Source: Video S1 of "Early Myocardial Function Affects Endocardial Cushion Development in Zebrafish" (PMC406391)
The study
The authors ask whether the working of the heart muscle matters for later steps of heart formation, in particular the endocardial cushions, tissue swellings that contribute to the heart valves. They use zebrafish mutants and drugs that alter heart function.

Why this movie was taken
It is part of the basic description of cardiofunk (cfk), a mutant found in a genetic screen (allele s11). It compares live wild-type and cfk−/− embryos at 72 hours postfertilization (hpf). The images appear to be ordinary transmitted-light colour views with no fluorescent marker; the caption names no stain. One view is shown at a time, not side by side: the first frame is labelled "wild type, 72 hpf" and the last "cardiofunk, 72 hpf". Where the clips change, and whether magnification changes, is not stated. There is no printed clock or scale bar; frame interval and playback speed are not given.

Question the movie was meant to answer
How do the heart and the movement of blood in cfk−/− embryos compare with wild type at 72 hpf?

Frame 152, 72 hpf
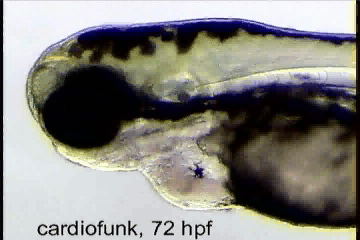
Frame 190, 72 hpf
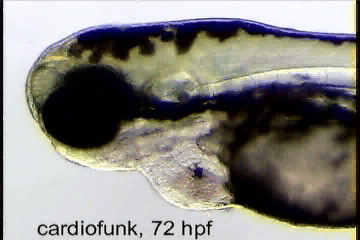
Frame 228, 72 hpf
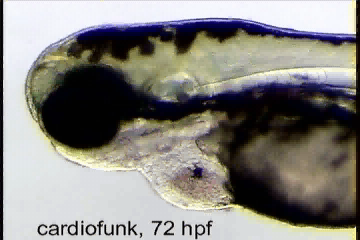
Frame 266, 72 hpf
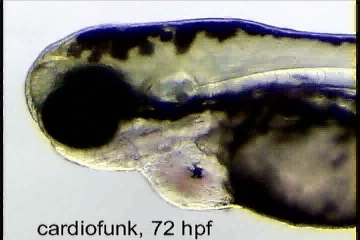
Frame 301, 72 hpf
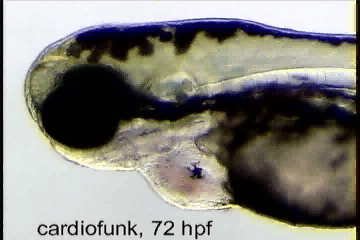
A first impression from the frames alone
Blood appears to swing back and forth through the canal of a mutant reported to lack cushions. Seen in the frames: tint lies forward at frames 163, 198, 232, 266 and 301, and in the yolk-side pool at frames such as 172, 206, 241 and 275, joined by a continuous band in between. Established elsewhere: reversing flow before valves form has been linked to valve development (PMC2773122), and this mutant is reported to lack cushions (PMC406396). Inference: if the return is true backflow, the canal endocardium receives reversing flow and still makes no cushion. Reversal alone would then not be enough. The missing cue could be shear strength, the timing of reversal, or a flow-independent signal from working myocardium. The absent cushions could also be a cause of the reversal.

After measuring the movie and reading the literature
Blood alternates between chambers in a valveless mutant
In one weakly pumping mutant fish heart, blood colour alternates between the two chambers on all 12 beats measured; the original paper calls this complete backflow, but the movie is too coarse to show which way the first chamber refills, and it cannot test whether backflow fails to trigger valve formation.

The direction of blood through the canal, which the reader's idea needs, could not be established from this movie. Beat by beat, tint at the canal stepped yolk-ward just after the forward chamber's peak in 8 of 12 beats (10 of 12 in a lower box; 5 of 12 in still tissue), but over three steps in only 5 and 7 of 12, and optical density did not agree. The yolk-side chamber also darkened first at its yolk end in 12 of 12 beats, as filling from the vein or a relaxing wall would give. My earlier beat-averaged result is therefore weak support. Red-green tint totals do not balance, and a vessel-traffic index failed to separate wild type from mutant.

What is seen is the alternation. In this one cardiofunk embryo the forward (ventricular) pool swells every 11.4 ± 0.5 frames, opposed to the yolk-side (atrial) pool in 12 of 12 beats, with the body still to about 0.2 px and no repeated frames. A tinted band joins the pools for about two frames. A healthy heart can also alternate in this way, and the wild-type atrium is hidden by yolk, so there is no matched control.

The source paper states the finding. The caption of this movie reports complete regurgitation from ventricle to atrium, and the text says lack of cushions leads to toggling of blood by 48 hpf; Fig 1I, opened and enlarged, carries the same statement. I put true regurgitation at about 80%, mainly on that report.

The further idea, that reversing flow reaches the canal yet is not enough to make a cushion, is untested here. This embryo's cushions, shear and endocardial response are unseen. The ring has already failed by 48 hpf and there was no circulation at 36 hpf, so the cue may have come too late, or the missing cushions may cause the reversal. Of 86 embryos with the early defect, 44 lacked rings. The alternative, a signal from working muscle, is the authors' own conclusion: 58% formed rings without flow and 14% failed with flow under BDM. Vermot and colleagues also found flow unnecessary for the ring, and egr3 mutants already show severe reversal without valve leaflets.

Video S2 is an earlier stage and shows no swing in the frames viewed, so the alternation was not replicated: 0 of 1 other movies. The sighting is ordinary, already published, and of low further interest; only the framing of cardiofunk as reversal without response is left, untested.

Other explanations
1) Normal alternation, with the atrium refilling from the vein while the ventricle ejects. For: anti-phase occurs in healthy hearts too; yolk-end-first refill in 12 of 12 beats. Against: authors report complete regurgitation and no forward flow; red-green canal step in 8 to 10 of 12. About 15% as the main account; a partial venous or wall-driven part is likely.
2) Wall movement, focus or compression moving the apparent tint. For: red-green and optical-density flow disagree, wall texture and compression blocks. Against: rhythm in 12 of 12 beats with the body still. About 5% as the whole cause of the alternation, but it may account for the measured flow direction.
3) The first reader's idea that reversing flow reaches the canal and is not enough for cushions. Not excluded, not tested: at 72 hpf the ring has already failed (48 hpf), circulation was absent at 36 hpf, and missing cushions may cause the reversal.

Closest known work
Nearest: PMC406391 (source, passages and Figs 1, 2, 3, 5 opened): the same regurgitation in this same movie, and a flow-independent muscle cue already argued; nothing is left as new in the observation.
PMC406396 (opened): synopsis, cfk lacks cushions, cushions can form without flow; no toggling described.
PMC2773122 (passages opened): reversing flow is present before valves form and its fraction matters for leaflets through klf2a; agrees that flow is not needed for the endocardial ring. Differs: manipulates gata1/gata2; cites Bartman 2004 for the ring in the passages read.
PMC11095463 (passages opened): egr3 mutants have an endocardial monolayer, no valve leaflets and severe retrograde flow; differs in that contraction and heart rate are not obviously affected.
PMC13025464 (passages opened): 2026 review citing Bartman; no cfk reversal reading found there.
Left as new: only the untested framing of cfk as reversal without response.

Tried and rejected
Anti-phase as proof of backflow: rejected, normal filling also gives it. Beat-averaged canal flow as proof of direction: downgraded after the per-beat test, because optical density disagreed and summed red-green flow was yolk-ward in only 5 to 7 of 12. Tint conservation: red-green totals do not balance. Vessel-traffic index: did not separate wild type from cfk (3.01 against 2.86), too insensitive, so absent circulation was not confirmed by me. Wild-type control: same period (11.4 frames) with a 3-frame lag between adjacent regions, but its atrium is hidden by yolk, so no matched control. One script failed for a missing library and was replaced. Red-cell tracking, cushion status, shear and klf2a: cannot be run on this footage.

